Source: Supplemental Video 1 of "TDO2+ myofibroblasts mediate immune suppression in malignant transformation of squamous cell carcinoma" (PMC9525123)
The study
The authors profile cells from human oral squamous cell carcinoma, precancerous oral leukoplakia and adjacent normal tissue. They study two kinds of myofibroblast, with and without the tryptophan-degrading enzyme TDO2, and how each relates to T cells.

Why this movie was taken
It is one of a pair of live co-culture movies, one for each kind of myofibroblast. Myofibroblasts from patients' tumours were sorted as TDO2+ or TDO2– using the surface protein MCT4 as a stand-in, left to adhere, and labelled with CFSE (green). CXCR3+CD3+ T cells (blue; dye not stated) sorted from healthy donors' blood were then added. The caption does not say which kind of myofibroblast this file shows. Single panel; colour is overlaid on a grey transmitted-light image. The methods give one image every 30 min for 8 h, but the file has about 53 distinct frames, so its exact timing is uncertain. No clock is printed. Scale bar 50 µm.

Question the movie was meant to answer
How are T cells positioned relative to the myofibroblast over time, and does this differ between the two kinds of myofibroblast?

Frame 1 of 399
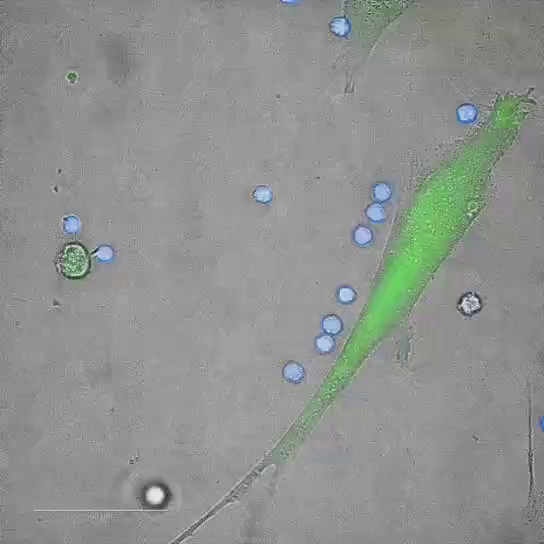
The system is a two-cell co-culture: a tumour-derived myofibroblast adhered to the dish, with blood T cells free to move around it. CFSE binds proteins throughout the myofibroblast's cytoplasm, so it marks the cell and its thickness but does not report TDO2 activity. Myofibroblasts are contractile, matrix-making cells that also secrete signals. In other work, CXCR3 guides T cells toward CXCL9, CXCL10 and CXCL11, while TDO2 starts the conversion of tryptophan to kynurenine, which can suppress T cells through the aryl hydrocarbon receptor. The experiment asks whether T cells approach, hold position or leave, and whether that depends on the myofibroblast type, which is not given here.

At the start, the myofibroblast is well spread and polarised, over 200 µm long, with a thick, CFSE-rich body, a ruffled, spiky end and a long thin tail. Seven T cells, each about 8 µm across, line one flank, most a few micrometres off its edge; an eighth sits by the ruffled end. Others lie farther away, beside a second myofibroblast or next to a small, round CFSE-labelled cell, perhaps a poorly attached myofibroblast. Most T cells are round, without a clear leading edge or uropod, so they are probably not crawling fast. The one-sided row could reflect recruitment or simply where they settled; only their later movement can tell.

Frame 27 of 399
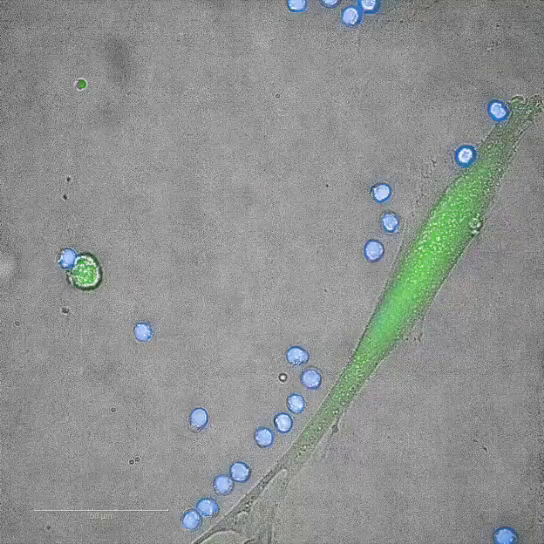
T cells are accumulating beside the myofibroblast: about 14 now line the same flank, up from eight, with the row extended along the thin tail. Two at the opposite end touch or nearly touch the myofibroblast, but most still sit a few micrometres off its edge. Dispersed contact-free placement fits a local chemokine or matrix-bound cue better than stable adhesion, but the other flank remains empty, which a cue spreading evenly would not explain. Late settling or medium flow could also add cells, and the T cells moved too far between images to trace individually. Their round shapes still give no sign of directed crawling.

The myofibroblast has narrowed, its CFSE-rich cytoplasm has thinned at the ruffled end, and a side protrusion has gone, while the tail has spread into a thin web. This is probably actomyosin contraction and protrusion remodelling. The second myofibroblast has withdrawn from view, leaving T cells near its former place, and one T cell now presses against the small CFSE-labelled cell.

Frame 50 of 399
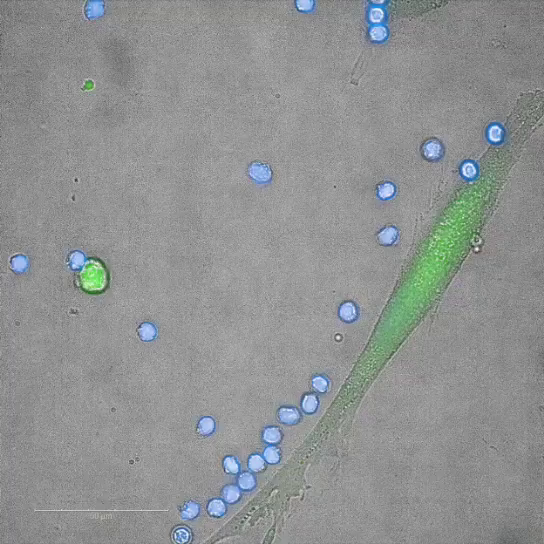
T cells keep gathering along the same flank of the myofibroblast, now about 18 instead of 14, and most of the gain is beside the tail. There the scattered row has become a crowded chain whose members often touch one another. T-cell contacts could help hold neighbours in place, but the chain still sits mostly a few micrometres off the myofibroblast. The opposite flank stays empty, so a secreted cue alone remains an incomplete explanation; a thin matrix or flow toward one side could contribute.

The myofibroblast's thick body has shifted several micrometres tailward, carrying a vesicle on its edge, while its tail has spread into a broader, ragged lamella. The two T cells near the ruffled end, probably the same pair, shifted in the same direction and stayed beside the edge, suggesting adhesion. The T cell on the small CFSE-labelled cell also persists. A CFSE-labelled process, probably from the second myofibroblast, has re-entered view with T cells stacked beside it, so its withdrawal was not permanent.

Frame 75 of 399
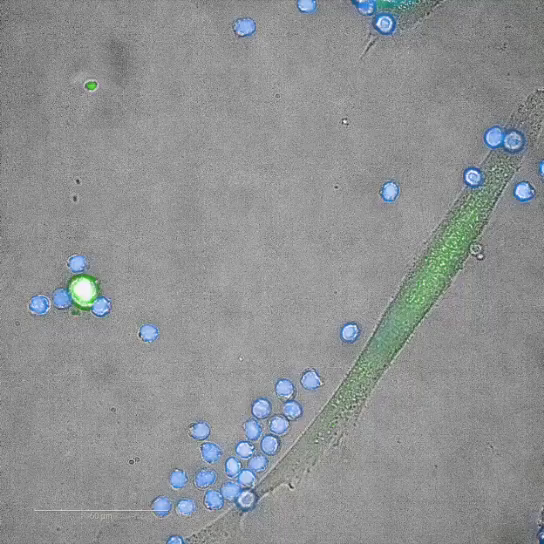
T cells are now piling up beside the myofibroblast's tail rather than lining it: the group there grew from about 13 to 21, and the single chain became a loose band two to four cells deep. Most still have no contact with the myofibroblast, so direct adhesion cannot hold the outer ones. A local chemokine field or T-cell contacts could, though continued settling or flow remains possible. One T cell now overlaps the lamella's edge, and a few are oval or slightly pointed, a weak hint of crawling. The same-looking pair persists near the ruffled end, joined by a third cell, while a T cell lies just off the opposite flank, so that side is no longer strictly empty.

The small CFSE-labelled cell has gained T-cell neighbours too, with about three touching it, so gathering is not limited to the spread myofibroblast. Its stronger CFSE signal could reflect rounding or focus. The main myofibroblast has dimmed along its body, probably by flattening, and its ragged tail margin has smoothed. A T-cell-dye signal is now clear over part of its body, and stronger over the second myofibroblast, where no T-cell outline fills it. Dye taken up from T cells, or T cells out of focus, could explain this.

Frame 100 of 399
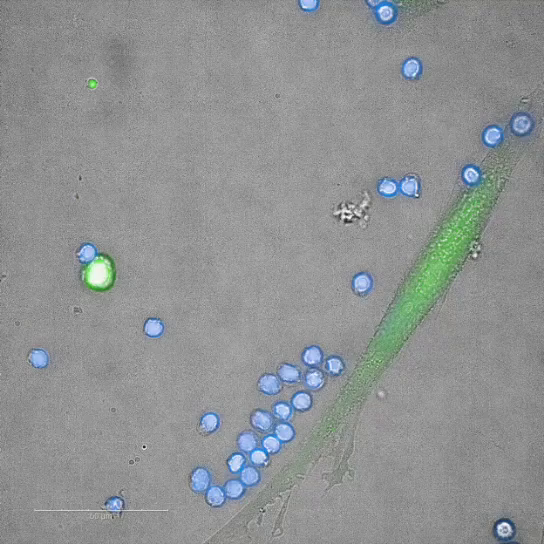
The T cells beside the myofibroblast's tail are regrouping rather than still accumulating: the loose group of about 21 is now about 18, mostly packed two or three deep and extending closer to the cell body. The T cell that overlapped the lamella is no longer there, and the band sits several micrometres off the tail. T-cell contacts probably help hold it together, perhaps with a local chemokine cue; stable myofibroblast adhesion cannot explain its spacing. Continued settling alone does not explain the reorganisation, though medium flow remains possible.

The small CFSE-labelled cell has shifted and lost all but one touching T cell, so most of those contacts were short-lived. In contrast, three T cells remain by the ruffled end, although the former pair has separated.

The myofibroblast's tail has narrowed and now bears ragged branches on the T-cell-poor side, probably through edge retraction alongside local protrusion. Its brighter body suggests thickening as it contracts, although focus could contribute.

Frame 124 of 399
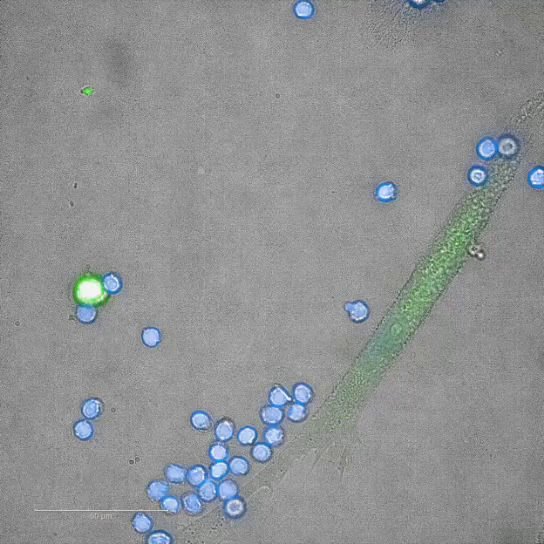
The T-cell group is moving along the myofibroblast rather than spreading over it. It now has about 22 members, up from 18, but its leading end has drawn back roughly 13 µm from the cell body toward the tail's far end, beyond a 3 µm drift of the whole field, so the approach in the last interval was temporary. The compact band has loosened into linked clusters with gaps. Most T cells still avoid contact, although one now touches or overlaps the thin tail edge. Shifting neighbours suggest weak, reversible T-cell contacts, probably within a local cue. Flow remains possible, since a nearby debris clump has vanished.

One T cell in the group has a short, pointed protrusion and a lone one beside the body has a small bud; these could be crawling protrusions or blebs. Three T cells still sit at the ruffled end, one of them with about half its earlier dye, while the small CFSE-labelled cell now has two neighbours.

The myofibroblast has dimmed, its tail has spread and its ragged branches have become a short, spiky fan. It has probably flattened again, reversing the suggested thickening, although focus may contribute.

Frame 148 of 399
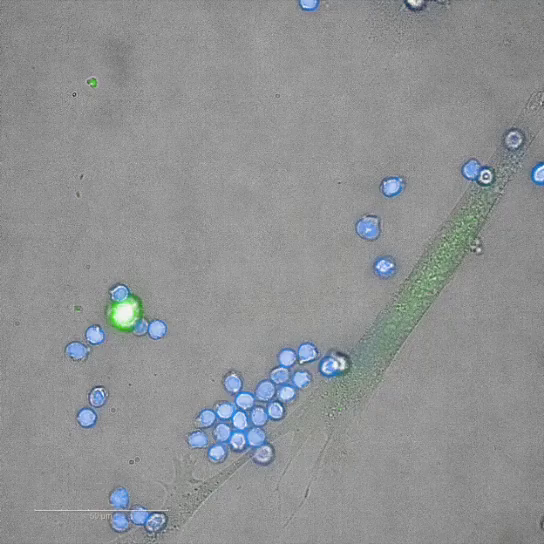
The T-cell group has slid back along the tail toward the myofibroblast's body, reversing the last shift, and apparently as a unit. About 19 members keep much the same neighbour order while moving roughly 14–18 µm relative to the dish and packing closer, with the rear shifting most. Their contacts therefore look more cohesive than my last note suggested. The whole field drifted about 4 µm the same way, too little to explain the slide. Uniform flow fits poorly because the small CFSE-labelled cell and its neighbours moved another way. Since most T cells remain round, the raft may be partly dragged by the myofibroblast or its matrix.

The myofibroblast supports that possibility: its tail has narrowed to a strand with branched projections, while long, thin fibres, probably retraction fibres, have appeared on the T-cell-poor side. Contacts remain few. One or two overlapping T cells touch the body near the tail's base, and three remain at the ruffled end. Two of those three have lost more than half their T-cell dye while free T cells keep theirs, so bleaching alone is unlikely; these attached T cells may be leaking dye or dying. Three lone T cells now flank the body instead of two. Four others remain near the tail's far end, outside the raft.

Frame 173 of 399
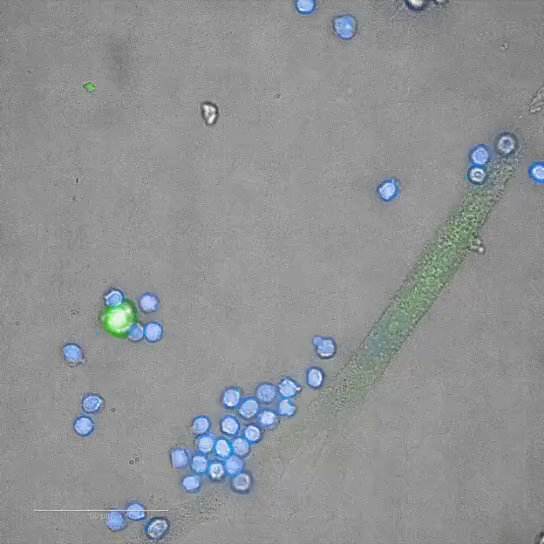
The T-cell raft has reversed again, moving about 12 µm toward the tail's far end while most of its roughly 18 members keep their neighbours, which supports cohesion. The myofibroblast's strand-like tail has meanwhile flattened into a thin, broad veil, and its retraction fibres have faded. Over the last three intervals the raft has moved bodyward when the tail narrowed and tailward when it spread. This strengthens the idea that the myofibroblast or attached matrix mechanically carries the raft, although active T-cell migration is not excluded.

Contact with the thick body remains weak: the overlapping T cells at the tail's base are gone, leaving two cells just off the edge, one with a rounded lobe, probably a bleb. Two of three lone flanking T cells have also left their positions. Three T cells remain at the ruffled end. The small CFSE-labelled cell shifted little beyond field drift. Three T cells still surround it and a fourth is now nearby, so contacts there are persisting, although shared drift alone says nothing about adhesion.

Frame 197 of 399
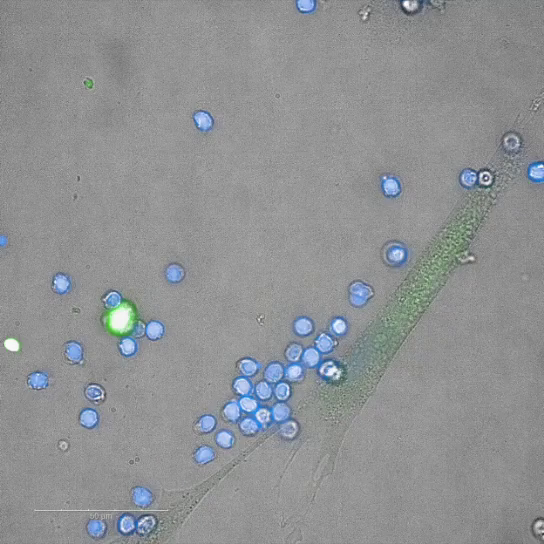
The T-cell raft has swung back toward the myofibroblast's body, its largest shift yet at about 25 µm, while the tail has again pulled in from a broad veil to a thin strand with branched retraction fibres. This fourth pairing of tail narrowing with bodyward movement strengthens the case for mechanical coupling, probably through actomyosin contraction pulling on attached matrix. Debris and the small CFSE-labelled cell barely moved, so field drift cannot explain the shift, although flow that moves only loosely attached cells could. The core keeps much of its neighbour order, but three cells trail behind with gaps, suggesting that their links are weaker. Active migration by some T cells remains possible.

Direct contact is still rare. One granular, refractile T cell overlaps the body near the tail's base, perhaps stressed or sitting above the others, while two more lie along the flank without touching. Three remain at the ruffled end; two of them are now dye-poor and refractile, while the third is still well labelled. The small CFSE-labelled cell keeps about three of its T-cell neighbours and gains one, supporting more durable adhesion there.

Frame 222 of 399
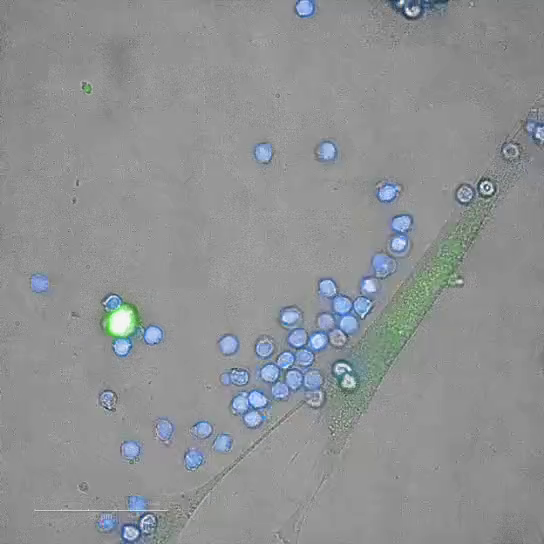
The myofibroblast is probably contracting further from both ends. Its body is brighter with CFSE and its tail is pulled to a thinner strand. The vesicle on its edge has moved about 7 µm tailward and the three T cells at the ruffled end a few micrometres the same way, while the raft has shifted about 12–16 µm bodyward. This convergence supports mechanical coupling, and the usual reversal is absent. The link is not uniform, however: the trailing T cells barely moved.

The raft, now about 22 T cells, has also loosened, and five T cells extend it in a chain along the body's flank. Fewer remain far to the raft's side, so some recruitment is likely, though individual paths are untraceable. One T cell points toward the body's edge, a hint of migration. Two refractile profiles overlap the body where one did, probably a second T cell joining. The last well-labelled T cell at the ruffled end has now lost much of its dye, so all three clinging there have faded; a lone T cell far from the myofibroblast has faded too, so contact is not required. Three T cells still hold the small CFSE-labelled cell.

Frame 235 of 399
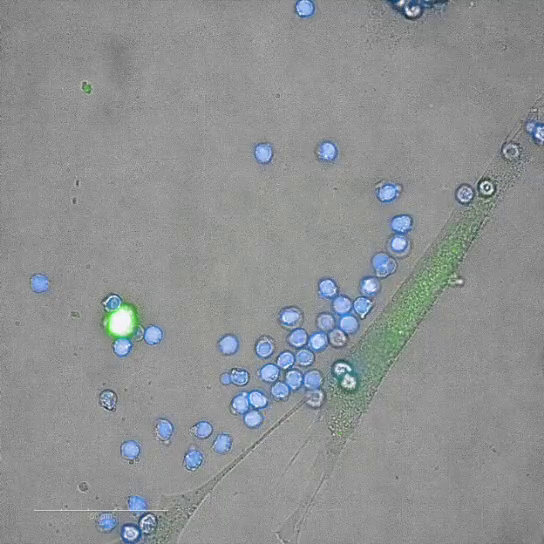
Neither the T cells nor the myofibroblast changed over this interval, because the file is still holding the same image. Every T cell keeps its position and outline, including small blebs and the pointed cell facing the myofibroblast's edge, and the myofibroblast's strand-like tail and edge vesicle are also fixed. No biological time has passed, so this is not a pause in migration or contraction; it neither supports nor weakens mechanical coupling, and does not show that the raft has settled stably.

The held image is rendered more sharply. One T cell in the chain along the body now resolves into two overlapping profiles, either two T cells or one with a large bleb. A small, unlabelled vesicle or bleb sits between the small CFSE-labelled cell and one T-cell neighbour. The thin fibres beside the tail's base are also clearer, which fits retraction fibres left by the earlier narrowing.

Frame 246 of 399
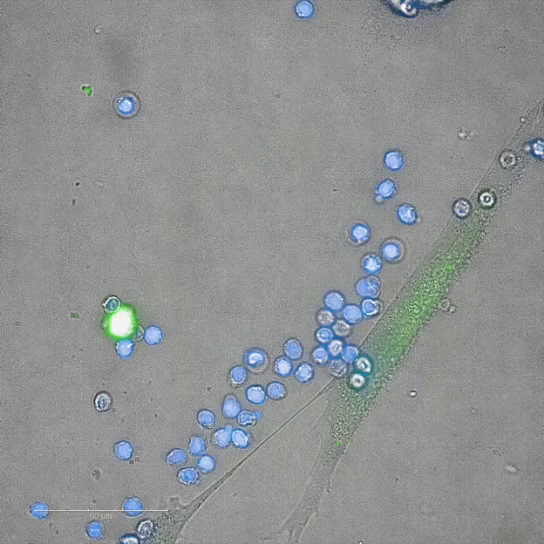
The T-cell raft is stretching along the myofibroblast into a long, narrow band that follows the body's flank and the tail. The total is little changed, at about 35 against 33, so this is mainly redistribution. About ten T cells pack around the tail's base, where two or three now touch or nearly touch the body edge beside the overlapping pair. The middle of the raft has moved about 10–15 µm tailward and closed on the trailing T cells, which stayed within about 4 µm of their places.

This weakens my earlier link between raft movement and tail shape, because the tail stayed a thin strand while part of the raft moved tailward. Active crawling or local matrix rearrangement probably contributes. The pointed T cell has rounded up, so its protrusion was transient.

The myofibroblast's edge vesicle has moved about 10 µm tailward, and the three cells at the ruffled end about 4–5 µm, consistent with continued retraction and adhesion there. These three have now lost most of their T-cell dye. Its fine fibres have widened into a second thin process, suggesting renewed protrusion. The small CFSE-labelled cell retains its three T cells, one of which has also faded sharply while the other two have not.

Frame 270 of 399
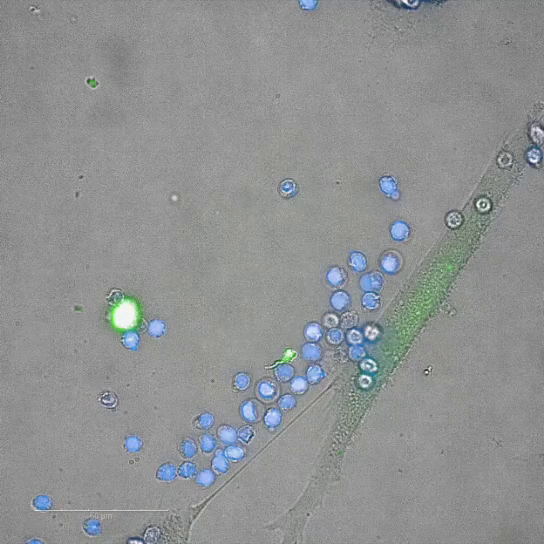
The T cells are converging along the myofibroblast's tail strand. The band's count is about the same (35), but cells at its tail end moved about 10 µm bodyward and inward with their order kept, while those along the body's flank moved about 8 µm tailward. Several now nearly touch the strand, and three T cells have newly taken up the vacated end. The strand stayed thin, so tail narrowing cannot account for this; crawling toward a local cue or hidden matrix tension is more likely. Most T cells remain round, so crawling is still unproven.

Direct contact rises modestly. The refractile pair stays on the body near the tail's base, and a third round cell now overlaps the edge beside it, suggesting some contacts are durable. A CFSE-rich fragment with a thin tail has appeared among the T cells, probably shed myofibroblast material.

The myofibroblast keeps pulling in its ruffled end: the three faded cells there moved about 4–8 µm toward the body relative to the dish. The small CFSE-labelled cell, its three T cells and labelled debris all shifted about 3 µm together, which is field drift, but the lasting contacts still support adhesion.

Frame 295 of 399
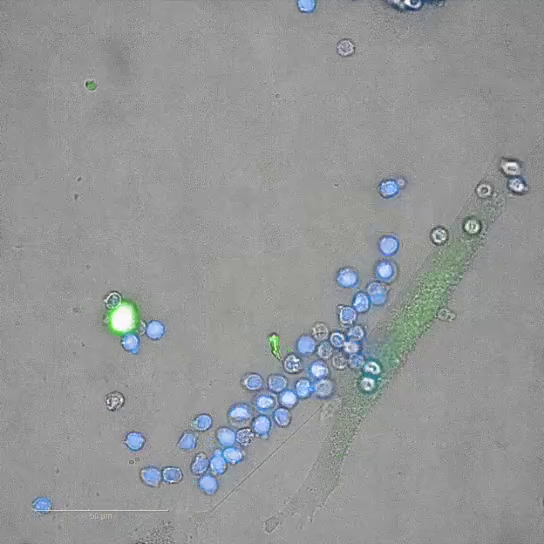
The myofibroblast is pulling in its ruffled end and carrying attached round cells with it. Cells near the tip moved 12–16 µm toward the body, the two farther along moved 7–9 µm, and the refractile pair near the tail's base moved only 1–2 µm, about the same as the field drift. This gradient fits cells riding on a shortening myofibroblast, probably through actomyosin contraction, better than independent crawling or flow. The riders are probably faded T cells: they occupy the places of T cells that were well labelled earlier and lost their dye stepwise.

The tail is retracting too: its thin strand is fainter and has lost its flared far end, while the second process has drawn back into a blunt tip and a short spike.

The T-cell band, about 36 strong, is hardly changed in number but packs more tightly around the tail's base. The refractile pair persists, but the third cell overlapping the edge has apparently moved off, so that contact was brief. The CFSE-rich fragment has turned and shortened, fitting loose shed material. Three T cells beside the tail's lost far end have left view with it.

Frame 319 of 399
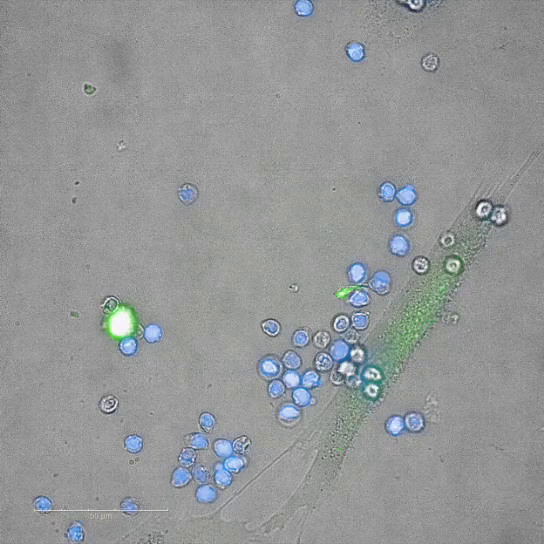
The T-cell band has split. About 19 T cells crowd around the tail's base, with seven more strung along the body's flank, while about ten stay beside the tail, moving only with the 2–3 µm field drift. A gap of roughly 20 µm separates the groups, although the total remains near 36. Cells from the middle probably moved bodyward, by crawling or local pulling. The tail has spread again into a thin, ribbed veil, so this bodyward shift further weakens the tail-shape coupling I proposed.

The myofibroblast keeps retracting its ruffled end, leaving long retraction fibres as its T cells travel about 13–20 µm bodyward. The refractile pair barely moves beyond the drift, supporting durable attachment. Two more refractile T cells now lie beside it at the body's edge, perhaps new contacts.

Two T cells have appeared near the opposite flank without touching it. The CFSE-rich fragment moved about 33 µm and now lies among three T cells, perhaps dragged by one. The small CFSE-labelled cell retains its three partners.

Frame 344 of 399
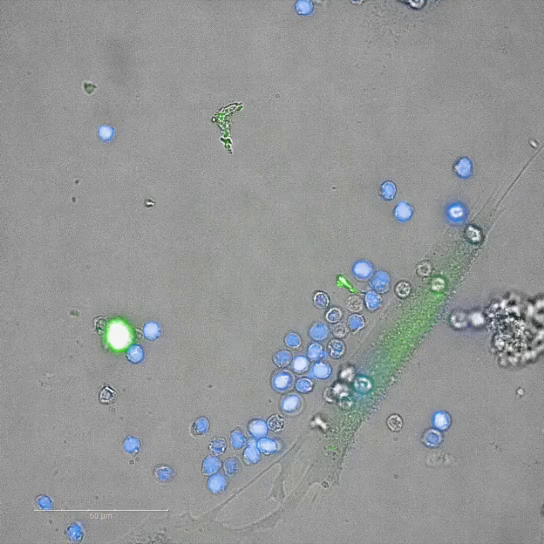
The T cells beside the myofibroblast's tail have moved back toward its body, nearly closing the gap and making the band almost continuous again. About eight travelled 12–15 µm with their neighbour order largely kept, while those at the tail's base mostly reshuffled in place. Cohesion or a shared local pull fits better than independent crawling. The tail remained broad, remodelling into looped lamellae, so tail narrowing again cannot explain the movement.

The myofibroblast keeps retracting its ruffled end, drawing attached cells 9–14 µm bodyward. These riders and most refractile cells on the body now hold almost no T-cell dye. Riders in these places were fully labelled earlier and faded over several hours, so they are probably T cells that leaked their dye, perhaps dying, rather than another cell type. T-cell-dye signal over the body near the tail's base suggests that the myofibroblast took some up, although light from overlying cells could contribute. Only one of the refractile pair remains clearly on the body.

Across the opposite flank, a large granular mass has arrived, probably dead cells or debris, and two labelled T cells now lie farther from the edge. Medium flow may contribute there.

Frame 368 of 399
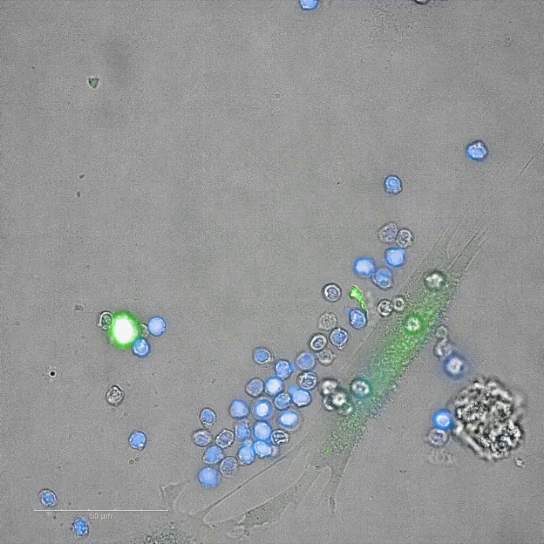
The myofibroblast continues to retract its ruffled end, probably by actomyosin contraction: the tip now lies far back, with long retraction fibres beyond it, and two attached round cells have ridden about 20–24 µm bodyward relative to the dish. The refractile cell near the tail's base barely moved, so shortening is again greatest at the ruffled end.

The T-cell band moves the opposite way. About ten T cells near the tail's base shifted 8–15 µm tailward with much of their order kept, while those farther along mostly followed field drift. They now form one compact group of about 22, still largely off the myofibroblast. The tail extends broader lamellae and a pointed process, which again pairs tail spreading with tailward movement, though crawling could explain it too. The CFSE-rich fragment stays against the same T cell, supporting tethering.

Across the opposite flank, the granular mass travelled over 30 µm to two T cells that hardly moved. Medium flow may therefore move loose material without shifting adherent cells, so it cannot be excluded for the loosely attached T cells of the band.

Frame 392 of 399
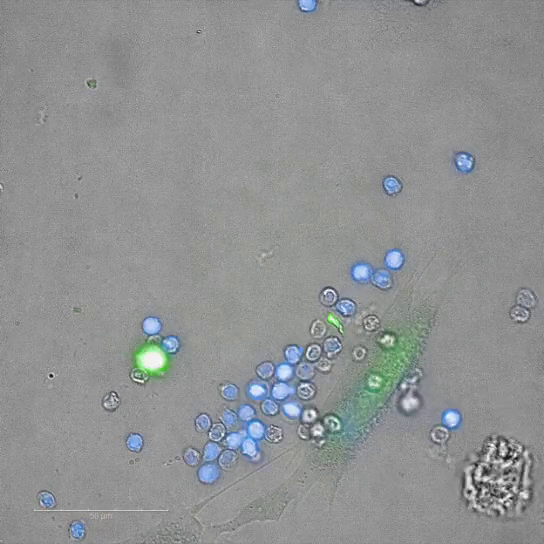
The myofibroblast is now hauling its whole body tailward, not just pulling in its ruffled end. Attached round cells show this gradient: those on the body near that end ride about 25–29 µm and the refractile cluster about 13 µm, so the body shortens as it translocates, probably through actomyosin contraction with rear release. Its tail lamella shrinks and its pointed process disappears.

Most T cells in the band do not follow, shifting or reshuffling only a few micrometres. The body instead brings its refractile cluster against the band. This weakens my idea that the myofibroblast carries the raft, and shows that proximity can change without T-cell approach.

The small CFSE-labelled cell moves about 14 µm and turns roughly 80°, its three partners keeping their order around it. This rigid rolling is much stronger evidence for firm adhesion there. Across the opposite flank, the granular mass leaves two T cells behind, so that contact was incidental.

